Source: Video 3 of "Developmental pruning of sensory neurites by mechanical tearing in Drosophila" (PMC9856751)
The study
Class IV dendritic arborization (c4da) neurons are sensory neurons under the larval skin that lose their dendrites, but not their cell body, during metamorphosis. The authors film these neurons in living early pupae to ask how dendrites become detached from the cell body.

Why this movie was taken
It belongs to a set of long time-lapses following the position of the cell body and the state of the dendrites together. One dorsal c4da neuron is labelled with ppk-eGFP; the caption says epidermal cells also carry ECad::GFP, which marks their boundaries. No experimental treatment is stated. Single panel, inverted grey scale (dark = fluorescence). The coloured line is an added trace of cell body position, colour-coded by time (apparently blue early, red late). Spinning disk microscope, 25°C, one frame every 5 min, 0 to 390 min after puparium formation (printed clock). Focus was readjusted every 1–2 h. No scale bar in the frames.

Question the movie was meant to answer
Does the cell body change position during the early pupal stage, and what happens to its dendrites over the same period?

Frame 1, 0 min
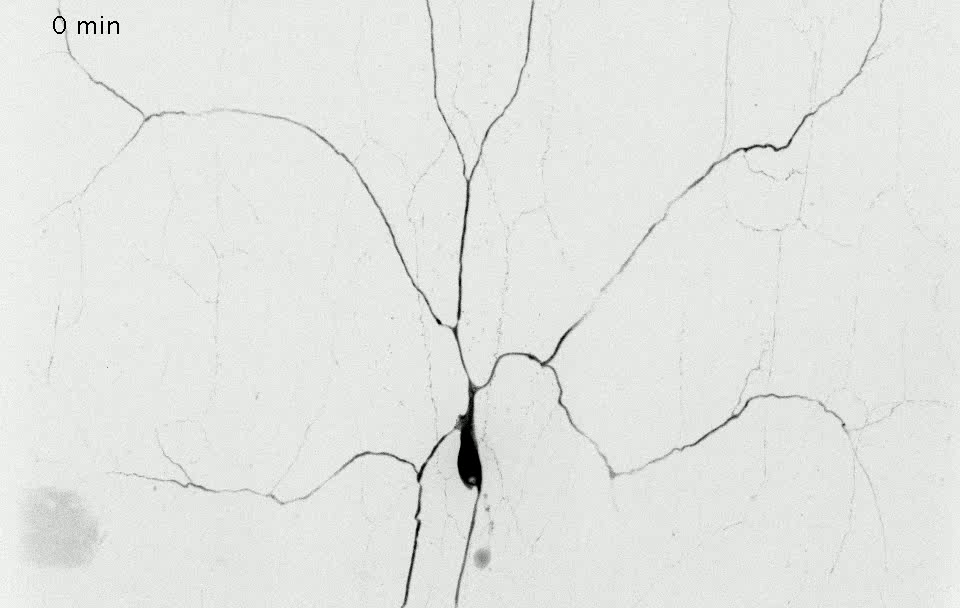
This c4da neuron is a nociceptor that spreads its dendrites in a nearly flat sheet beneath the larval epidermis and sends one axon toward the ventral nerve cord. Known from other work, dendrites of these cells are held against the epidermis and its extracellular matrix, so cell body and arbor could be pulled differently if the tissue moves. At puparium formation, an ecdysone pulse starts metamorphosis: the neuron remodels its cytoskeleton and membrane, its proximal dendrites thin and break within hours, and the detached branches are cleared, while soma and axon survive. The movie asks whether the soma shifts during this period, and how that relates to dendrite detachment.

At 0 min the neuron still has its larval form. The ppk-eGFP label fills a teardrop-shaped soma, and every primary dendrite can be followed continuously back to it, with no gaps at the proximal branch points where severing typically occurs. The thin, unbranched process leaving the soma opposite the main dendritic trunk is probably the axon. Some primary branches curve rather than run taut, and finer branches remain, faint and slightly beaded; being so thin, they hold little GFP, so their patchiness alone does not show degeneration. ECad::GFP does not yet outline epidermal cells clearly, so the frame offers no epidermal landmark against which to judge soma movement.

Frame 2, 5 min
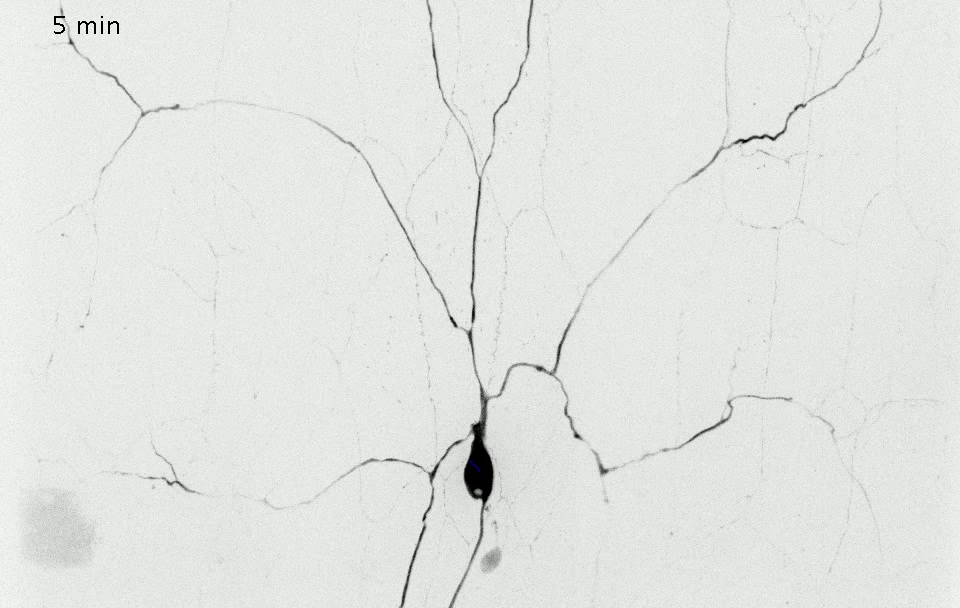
The soma and its nearest dendrites have shifted together within 5 min, while much of the outer arbor has not followed. The cell body moves diagonally by about a fifth of its own length, partly toward the probable axon and about as much sideways, toward the fork at the end of the arched dendrite. The trunk, its branch points and the lateral dendrite's first fork go with it, mostly sideways. The far fork of the long primary dendrite and several fine branches stay almost in place, and the outer bend beyond the arched dendrite moves the opposite way, so drift of the whole sample cannot explain the movement.

The arbor absorbs the mismatch by deforming: the long primary dendrite straightens as its base is carried about 5% farther from its outer fork, while the branch on the other side becomes more crooked as its ends draw about 15% closer. Tissue squeezed on one side and stretched on the other fits a local body-wall contraction, with the thin dendrites probably held by the epidermis or matrix, though nothing here reports muscle. The soma also looks broader, from relaxation or a focus change. All primary dendrites remain connected, so this is displacement without severing; one interval cannot tell a lasting shift from a twitch.

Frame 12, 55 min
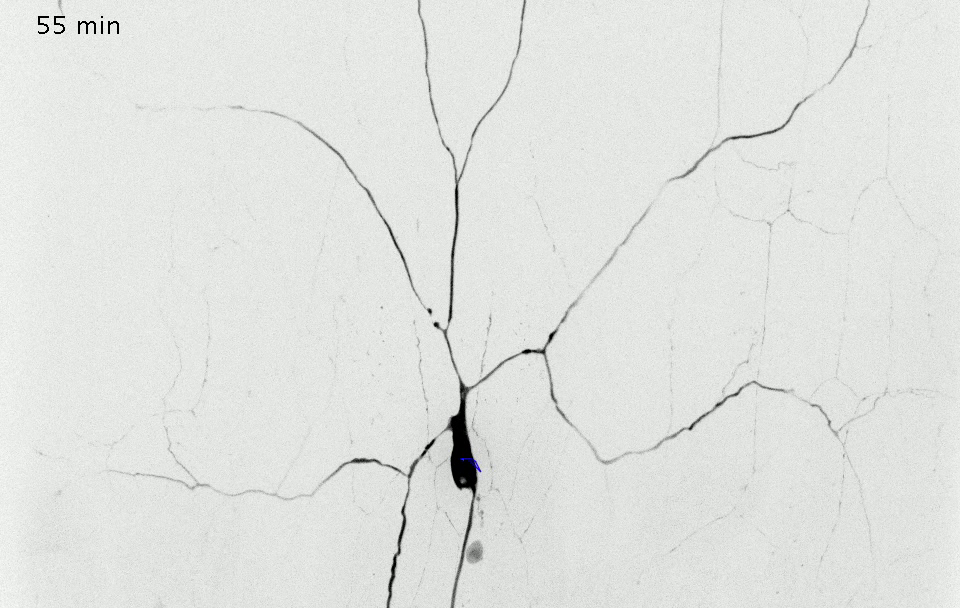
The soma's first displacement proves to be mostly a transient excursion: by 15 min the cell body has swung back toward the dendritic trunk, close to its starting point. It drifts slightly further until about 30 min, then nearly stops. Neighbouring branch points shift with it, while the far fork of one long primary dendrite barely moves. A brief body-wall contraction followed by relaxation and slower tissue settling would fit better than active soma migration.

The arbor takes up slack as this happens. The kinked outer branch smooths early, and the arched link beside the trunk gradually becomes nearly straight, its ends moving apart. That suggests rising tension along this path, although the opposite lateral branch still bends.

At the base of another primary dendrite, two swellings flank a very thin segment, possibly the first local thinning. It still appears connected, so severing is not established. Fine branches look patchier, but changing focus could contribute.

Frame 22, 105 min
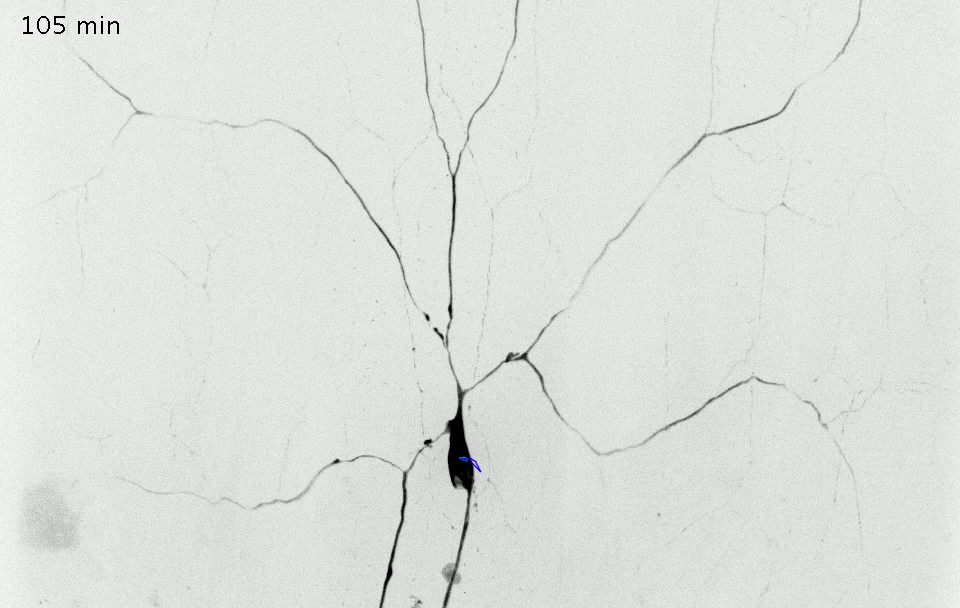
The soma holds almost still for these 50 min, drifting only slightly, yet its proximal dendrites keep remodelling. On one side, the nearest fork shifts steadily toward the soma while more distal bends of the same arbor stay nearly in place. The segment joining this fork to the trunk therefore shortens and loses its curve. This suggests proximal shortening or a local tissue pull, rather than a dendrite simply towed by a moving soma.

GFP-filled swellings become more prominent at the bases: a clump builds beside that fork, another bulges from the lateral dendrite near the soma, and by 105 min a small one appears on the central dendrite. Shortening may gather surplus membrane and cytoplasm there, although cytoskeletal breakdown or blocked transport could also do so. The thin segment between swellings noted earlier persists, but no primary dendrite clearly separates. Outer branches that appear at 80 min reflect refocusing, not growth, so fading fine branches nearby cannot be read as loss.

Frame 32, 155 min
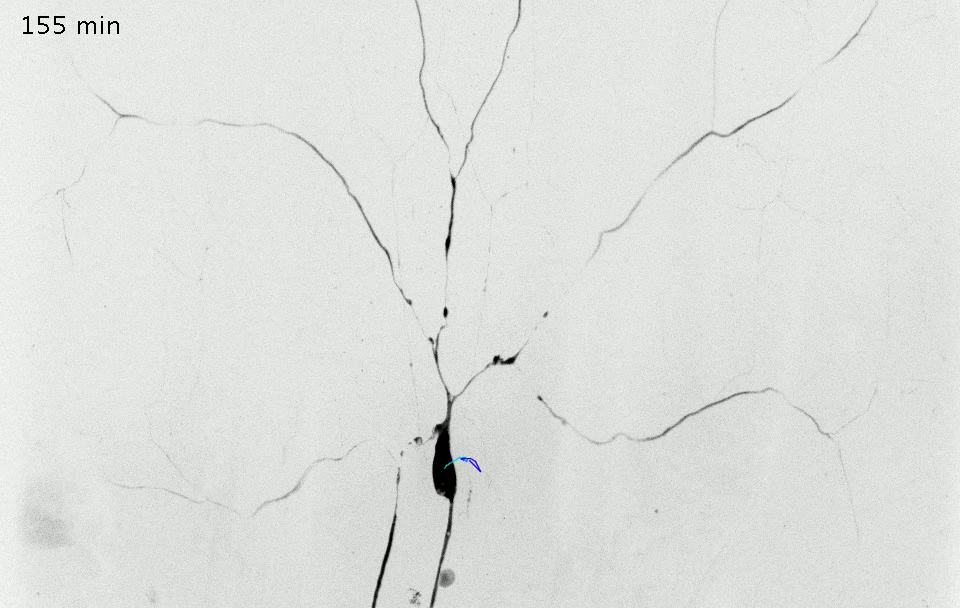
The neuron is thinning its proximal dendrites to the limit of visibility, while soma and probable axon stay intact. The soma drifts about a quarter of its own length, mostly sideways away from the fork whose branches are failing, and slows by about 140 min. At 130 min both daughters of that fork carry swellings joined by thin segments. The ascending daughter, which heads away from the axon, loses visible continuity beyond its outer bead by about 140 min. The transverse daughter shows a gap at 140 min, is joined again at 145 and 150 min, and shows no thread at 155 min. An intermittent gap means that a thread can empty of GFP or leave the focal plane without being cut, so severing is not yet established there.

The fork drifts along with the soma, and the segment joining it to the trunk does not lengthen. From the fork outward, the ascending path grows by only about 3% and the transverse path shortens slightly, so stretch is small, though weakened segments might need little. No soma jump accompanies a gap; the drift precedes the failures, but whether it contributes is unresolved.

The central dendrite is now beaded near its base, and the lateral one reduced to fragments near the soma. Cytoskeletal breakdown probably weakens these segments. Their coordinated failure makes the earlier swellings look like preparation for pruning.

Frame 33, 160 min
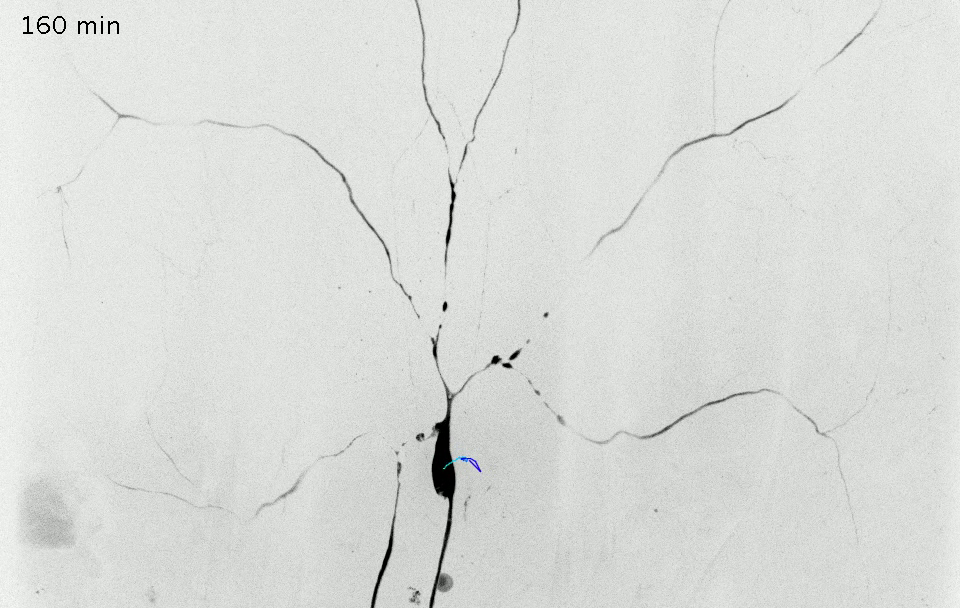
The neuron is losing continuity at several proximal dendrites almost at once, while the soma hardly moves. The long primary dendrite, still tied to the trunk by a thin thread at 155 min, now ends short of its base; the gap shows no strand, although focus changes at this frame. The link to the central dendrite, already faint at 155 min, has broken down into separate beads. On the other side, the clump at the fork has resolved into three swellings, and the thread along the ascending daughter has broken up into beads. The transverse daughter, with no visible thread at 155 min, is again joined toward the clump by a faint beaded strand. The lateral dendrite keeps a clump and a few beads between the soma and its own first fork.

Beading with narrow necks probably reflects cytoskeletal breakdown, with membrane tension pinching what remains. In other work, microtubules collapse before these dendrites thin and sever [PMC11267989], which fits the order here but is not reported by a GFP fill. Because the soma trace advances so little, a sudden pull from the soma cannot explain these changes, though stretch built up earlier or tissue tension could still contribute. Soma and probable axon remain intact.

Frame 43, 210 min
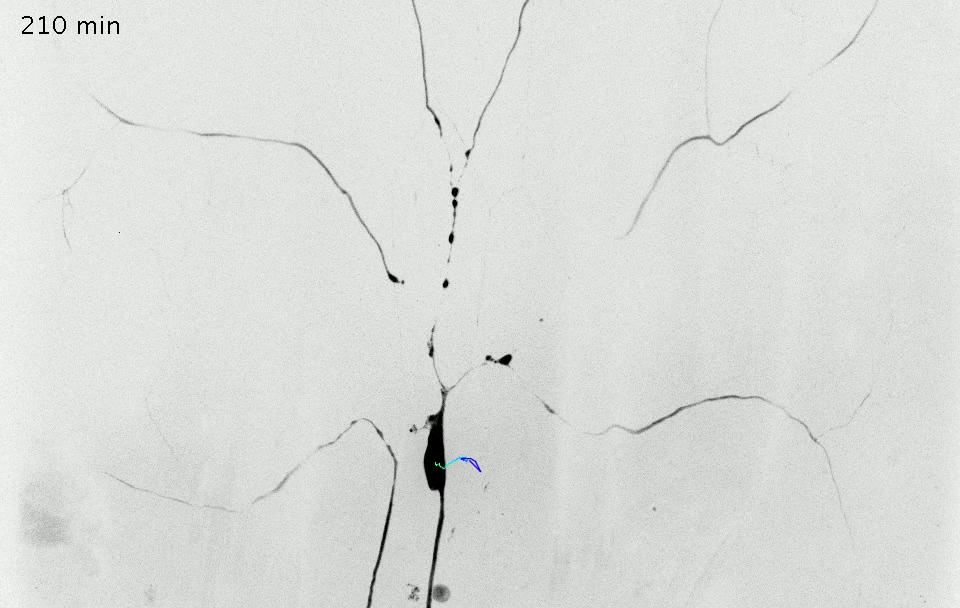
The neuron is emptying the bridges to its arbor, and some dendrite ends draw back while the soma makes only a small, irregular drift. A row of fine beads still spans the gap at the base of the long primary dendrite at 165 and 175 min and fades by about 185 min. By then the dendrite's GFP-filled end has pulled back by about half a soma length; it trails a fine thread at 200 min and ends in a compact bulb at 210 min. The ascending daughter recedes by a similar distance but more gradually. Both gaps widen far more than the soma moves, so soma displacement cannot account for them. Relaxing tension and membrane curvature could retract the ends, but cytoplasm draining from a collapsed thread would also shorten the visible dendrite.

Beading in the central dendrite spreads outward past its fork, suggesting that cytoskeletal breakdown continues along it. The swellings at the neighbouring fork coalesce mostly into one large bulb, presumably pooled membrane and cytoplasm, and the transverse daughter still seems joined to it by a faint thread.

The lateral dendrite's gap lies only beside the soma: beyond it the arch is continuous with the thick process running beside the probable axon. The probable axon remains smooth and connected.

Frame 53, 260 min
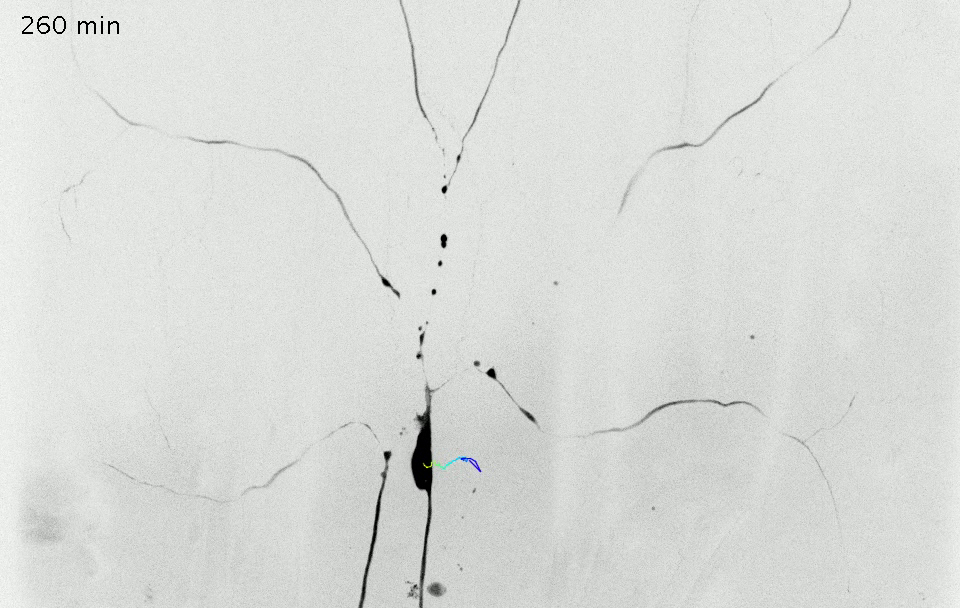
The neuron continues dismantling its arbor piece by piece. The lateral dendrite now fails at the bend where its arch meets the process beside the probable axon: the bend thins, holds by a thread at 235 min, and shows no clear link from 245 to 255 min, leaving a bulb on the thick stump. A faint strand seems to reach back toward the bulb at 260 min, so the membrane may not yet be cut. The soma drifts slowly toward this side, so being pulled by the soma is a poor explanation; local cytoskeletal loss and membrane pinching fit better.

The long primary dendrite was not free of the trunk after all. At 240–250 min a fine GFP-filled strand runs from its bulb to, or almost to, the bead chain at its old base, then fades again by 255 min. A collapsed membrane thread probably fills and empties, although focus may contribute.

The central dendrite progresses from beads on threads to mostly separate, rounded fragments, as expected when membrane tension reseals a failing tube. At the neighbouring fork the large bulb becomes more compact while a spindle-shaped swelling enlarges farther out, perhaps as cytoplasm redistributes; the thread to the trunk is faint.

Right-hand branches shift the same way as the soma, and farther, while the far fork of the long primary dendrite holds still, so the tissue is deforming unevenly. The probable axon stays intact.

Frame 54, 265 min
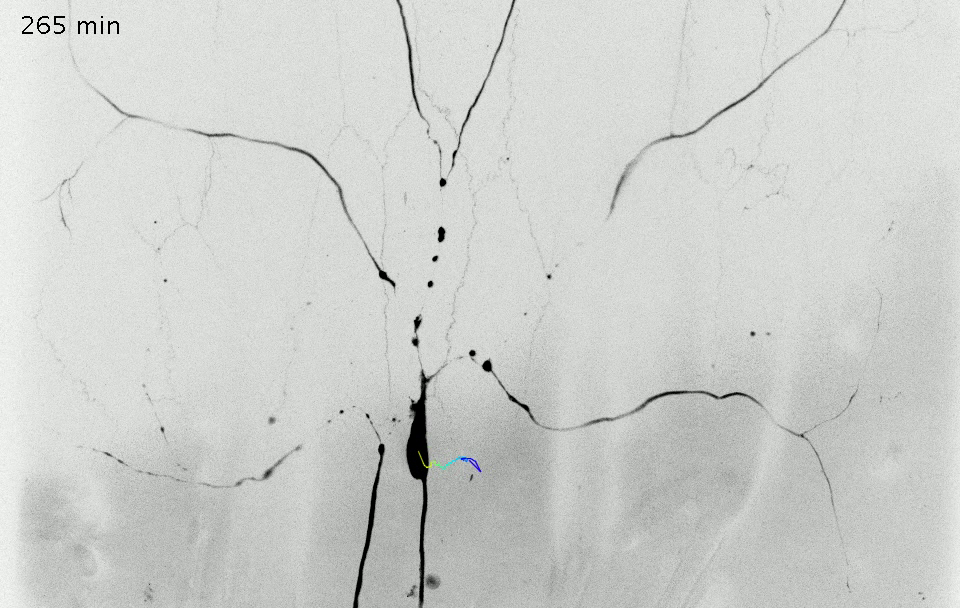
The lateral dendrite is now fragmenting along its arch, while the soma's apparent jump is mostly movement of the neuron together with its tissue. At 260 min the arch was a thin, smooth process; now it is a few beads on faint thread with gaps, even though the neuron is generally in sharper focus. Cytoskeletal loss followed by membrane pinching would explain such quick beading. A fine beaded strand still runs from the arch toward the bulb on the stump.

The soma trace steps toward the dendritic trunk, and the dendrite ends, central beads and distant branches shift the same way, by roughly half to nearly all as much. Faint background features hold still, so the tissue is moving under a fixed layer, probably the pupal case, and the soma's own share is small.

The spindle-shaped swelling resolves into two swellings on a branch that remains continuous farther out.

Fine terminal branches have reappeared across the field after refocusing. Many thus outlast the failure of their proximal dendrites, so detachment is well ahead of clearance here.

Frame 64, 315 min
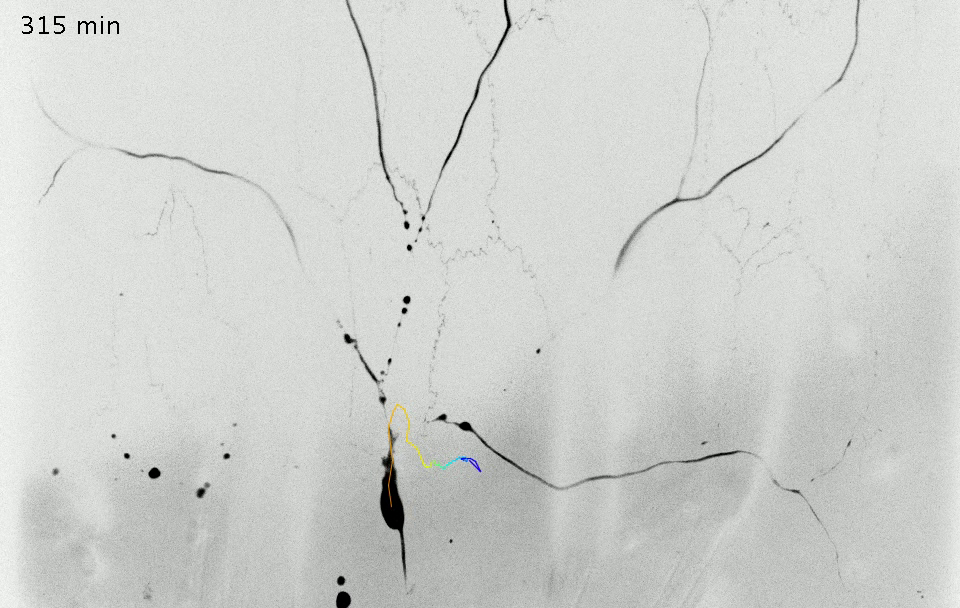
The neuron is breaking up dendrites that have lost continuity with it while soma and arbor move together. The soma rises toward the dendrites until about 290 min, then reverses by about one and a half soma lengths, well past its starting level toward the probable axon. The dendrite bulbs, central fork and right-hand branches follow both phases while faint background features stay fixed, so the tissue is probably sliding under the pupal case.

The process beside the probable axon turns from smooth to beaded within 5 min, between 265 and 270 min, then rounds into bulbs, while the lateral dendrite's arch and outer part condense into a few bodies. The axon stays unbeaded; its shorter visible length probably reflects focus. That contrast suggests compartment-specific cytoskeletal breakdown, with membrane tension rounding the fragments.

The long primary dendrite moves its failure point outward. From 275 min the strand between bulb and trunk refills with GFP and by 290 min is a thick segment touching the trunk's bead chain; bulb-to-soma spacing hardly changes, so this is refilling rather than regrowth or retraction. Meanwhile the dendrite beyond the bulb thins, and by 315 min a gap separates it from its smooth outer part.

The last faint link from trunk to the neighbouring fork disappears at about 310 min. Both late failures coincide with the downward swing. Soma-to-fork spacing barely changes, but the bulb is carried somewhat farther than the long dendrite's outer fork, so pulling could have helped there.

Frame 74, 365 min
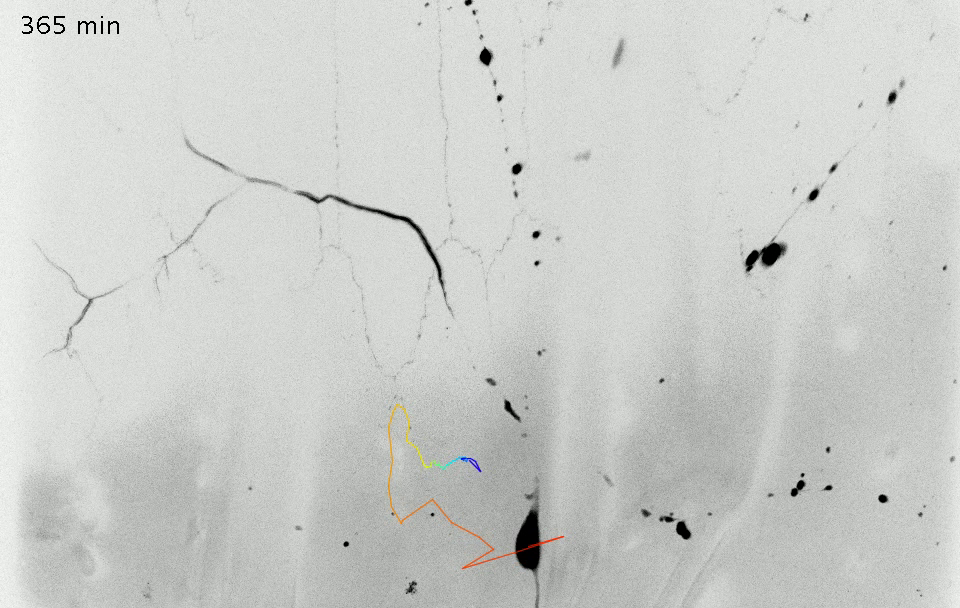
The detached dendrites now collapse branch by branch while the surrounding tissue makes large sideways swings. The ascending daughter of the right-hand fork is smooth near its inner end at 330 min, swollen and beaded by 335 min, then rounds into paired bulbs trailing beads. The central daughter branches also bead. The transverse daughter remains a thin, swollen process to 350 min, is in pieces at 355 min and is droplets by 360–365 min. Cytoskeletal disassembly and membrane rounding, perhaps with local proteolysis, would explain this.

The long primary dendrite behaves as two pieces. Its soma-side piece rounds into a bulb and a short spindle and loses its link to the trunk, whereas its outer part stays smooth through the same motion, with its side branches. Movement alone therefore does not set when a branch fragments.

The soma moves toward the right-hand branches, falls back at 350 min, swings out further by 360 min and partly returns. Dendrite ends and the smooth outer part of the long dendrite travel similarly, nearly two soma lengths in all, past fixed background, supporting tissue sliding rather than soma migration.

The soma's dendritic stump shrinks to a faint tip, perhaps partly through defocus, whereas the probable axon remains connected, though faint. Some fine terminals still persist, so clearance remains incomplete.

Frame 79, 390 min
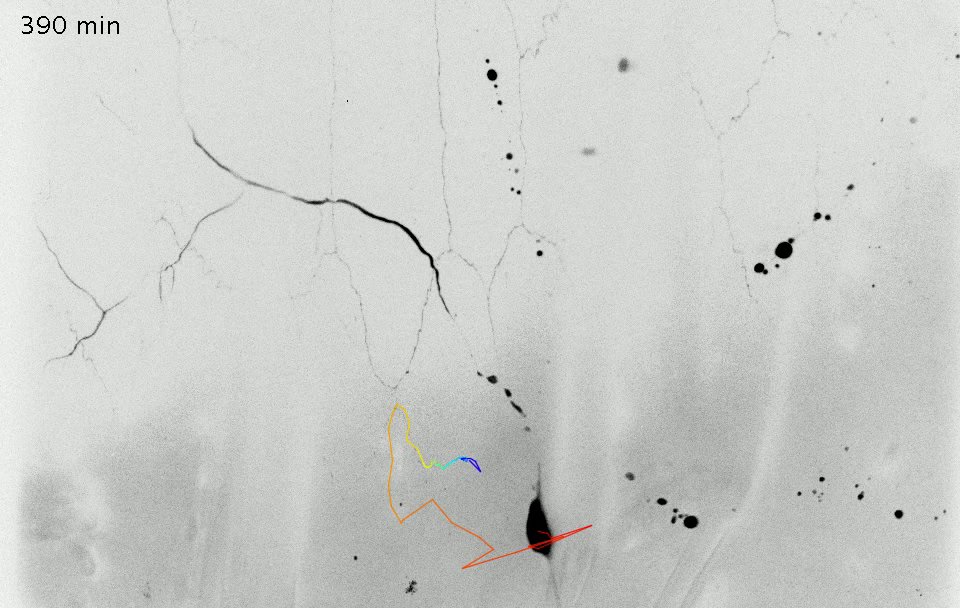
The detached dendrites are finishing their change from tubes to separate droplets, while the soma rides on moving tissue. Paired bulbs on the ascending daughter round up by 370 min, and its trailing strand resolves mostly into discrete bodies by 390 min. The transverse daughter's beads also become rounder and more isolated, as expected when membrane tension reshapes tubes that have lost their cytoskeleton. The soma-side remnant of the long primary dendrite divides into a short chain of beads. Its outer part remains smooth and retains fine side branches, so fragmentation differs even between two pieces of one dendrite.

The soma jumps toward the right-hand branches at 375 min, then mostly returns by 380 min. Droplets of the transverse daughter near it move equally far; the smooth outer dendrite and the ascending daughter move the same way by a little over half as much. The tissue is therefore sliding and straining at once. A thin stump reappears on the soma, so its earlier shrinkage was partly defocus. The probable axon is only faintly visible.

Overall, the soma does change position, but its largest excursions follow the first proximal failures, at about 130–160 min, and cannot have caused them. The last faint link to the right-hand fork and the outer part of the long dendrite separated during the large swings, so tissue movement may have helped finish these.

